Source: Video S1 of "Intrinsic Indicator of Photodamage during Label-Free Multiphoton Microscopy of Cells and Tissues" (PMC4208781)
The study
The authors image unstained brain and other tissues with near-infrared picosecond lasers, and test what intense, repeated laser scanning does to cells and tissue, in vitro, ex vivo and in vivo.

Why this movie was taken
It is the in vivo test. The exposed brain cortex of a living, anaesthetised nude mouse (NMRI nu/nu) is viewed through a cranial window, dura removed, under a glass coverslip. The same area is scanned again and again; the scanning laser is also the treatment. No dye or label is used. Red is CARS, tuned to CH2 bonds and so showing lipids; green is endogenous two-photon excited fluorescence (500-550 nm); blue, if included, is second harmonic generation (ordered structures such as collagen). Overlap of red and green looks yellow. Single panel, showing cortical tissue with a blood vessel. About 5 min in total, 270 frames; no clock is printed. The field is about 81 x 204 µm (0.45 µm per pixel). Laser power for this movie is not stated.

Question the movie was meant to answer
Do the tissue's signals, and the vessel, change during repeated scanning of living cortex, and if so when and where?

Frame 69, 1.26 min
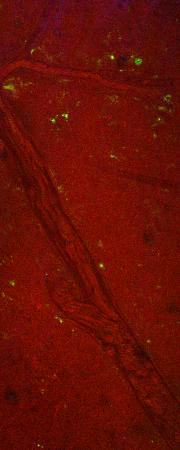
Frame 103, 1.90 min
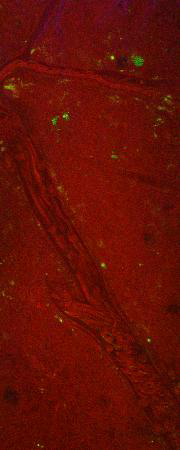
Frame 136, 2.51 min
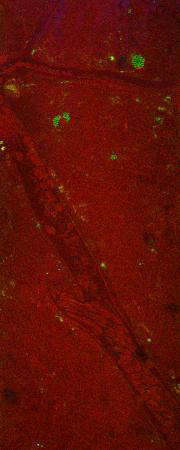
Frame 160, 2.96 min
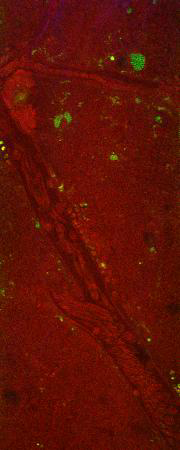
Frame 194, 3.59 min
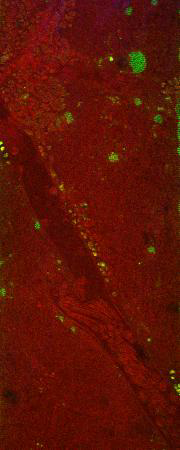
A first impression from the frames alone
A lipid-poor zone seems to widen where blood later fills, perhaps plasma leaking before red cells. Seen: from about 1.9 min, and clearly at 2.57-2.84 min, the tissue between the patch and the pair looks darker in CARS than before and than neighbouring neuropil. At 2.96-3.14 min lipid-rich blood occupies much of this zone. Known: plasma has little CH2 signal, and endothelial injury can leak fluid before cells. Inference: plasma or oedema may have opened the perivascular or subpial space before the wall let red cells through, giving a label-free warning of haemorrhage some 20-60 s ahead. The notes recorded a tenth of lipid signal lost beside the vessel but did not link it to the later bleed territory.

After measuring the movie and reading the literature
Dark fluid-like pocket opens before brain bleed
In one living mouse brain scanned repeatedly by laser, a lipid-poor pocket, perhaps clear fluid, spread beside a blood vessel and was then filled by escaping red cells, but a second bleed in the same movie had no such pocket.

When a small brain vessel is injured, clear fluid may leave before cells do. This movie may show that order without a dye, in one event. Three limits come first. No tracer or depth stack exists, so that the zone is fluid, and that the fluid is plasma, are untested. The movie has two bleed territories and only one was preceded by a dark zone; the upper one darkened no more than tissue that never bled. The other movie is a dead section and cannot test it.

The dark zone itself is real. Between the autofluorescent patch, the main vessel and the granule pair, CARS falls to 0.77-0.78 of its start by frames 141-160, while neuropil nearby stays at 0.93-0.96; luma agrees. A thin dark strip follows the vessel from frame 1. It creeps outward, then jumps about 5 µm and stops. The inner, middle and outer strips change at 2.17, 2.40 and 2.55 min, an order that held in all eight threshold settings.

Cell-like bodies appear at the upper left border at 2.49 min, in the zone at 2.71, and blood floods it at 2.94-2.99 min. The lead for this compartment is thus 20-64 s next to the vessel, depending on threshold, but only about 10 s at the outer edge. Cells had escaped elsewhere before the outer half opened, so 'plasma before cells' is not shown for the lesion as a whole.

Where the fast step was strong, blood followed: 14 of 16 field boxes, all one event. Yet it foretold only 14 of 33 boxes of that bleed and 0 of 19 of the other, and slow dimming is no guide (17 of 76 boxes bled). It is not a proven warning sign.

The best explanation is a perivascular or subpial cleft filling with fluid beside an injured vessel. Before any cell enters the zone, fluorescent processes inside it lose over half their contrast in step with the front, as if moved out of plane; blood then fills the pocket in three or four frames. CSF instead of plasma, local sinking of tissue, endfoot swelling and a shadow from blood above remain. Photochemical lipid loss is unlikely, as fluorescence does not rise there.

The passages read and Fig. 2 mention neither bleed nor pocket. Plasma spreading beyond the red-cell core after laser rupture is known (PMC3197572). What is left is a label-free front preceding cells, seen once.

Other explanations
1. CSF redistributed or drawn into an existing perivascular/subpial space rather than plasma: about 25%, inside the 60% above. Fits the strip present from frame 1; CARS cannot separate the two.
2. Local sinking or tilt of tissue so that the sloping vessel edge or CSF fills the plane: about 15%. For: in-zone processes and patch fade together, as defocus would do. Against a global focus change: drift under 1 px and SHG at the upper right steady at 0.99-1.03 to frame 160.
3. Swollen endfeet or injured neuropil (cytotoxic oedema): about 12%. For: diffuse 12-16% dimming on both sides of the vessel without bleeding. Against: sharp moving front, fast filling as one mass.
4. Shadow from blood pooling above the plane: about 10%. For: 3-7% extra dimming near the bleed after the flood, and the patch dims in both channels. Against: a 20% CARS shadow should cost TPEF only about 14% (inference), but in-zone TPEF contrast roughly halves before blood enters.
5. Photochemical lipid loss, the paper's mechanism: about 3%. Against: no TPEF rise in the zone (green 0.88-0.91).
6. Compression or display artefact: rejected; luma agrees and matched tissue differs.

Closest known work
Nearest, PMC3197572 (opened, passages): laser rupture of single mouse cortical arterioles with dextran-labelled plasma, n=14 haemorrhages. Same: laser bleed in living cortex, plasma spreading wider than the red-cell core, tissue pushed aside. Differs: deliberate rupture, both spread within seconds, tracer used. Left as new: in one event, a label-free dark front occupying a compartment tens of seconds before cells enter it.
PMC5648124 (opened, passages): CARS of brain haemorrhage with Evans blue in fixed slices after collagenase; not live, no sequence.
PMC12927245 (opened, passages): perivascular space size in living mouse cortex; same compartment, no bleed.
PMC11291892 (abstract only): periarterial spaces and the subarachnoid space.
PMC6362239 (abstract only): two-photon ablation of endfeet; no bleed sequence in the abstract.

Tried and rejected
Global drift or focus change. Duplicate or spliced frames (none). Colour-compression artefact. Patch displacement of 2 µm as evidence of pushing: withdrawn, because that window included cells beside the patch; strictly before blood it is about 1.3 µm and possibly biased. Process contrast in mixed windows: replaced by strictly pre-blood windows. Texture loss as proof of fluid: SD 2.4 before and after, uninformative. Total dimming as a predictor: fails (8 of 18 and 17 of 76 boxes bled). Upper bleed as a repeat: negative. Onset at 1.9 min for the whole zone: only the strip next to the vessel, and only at the loosest thresholds.

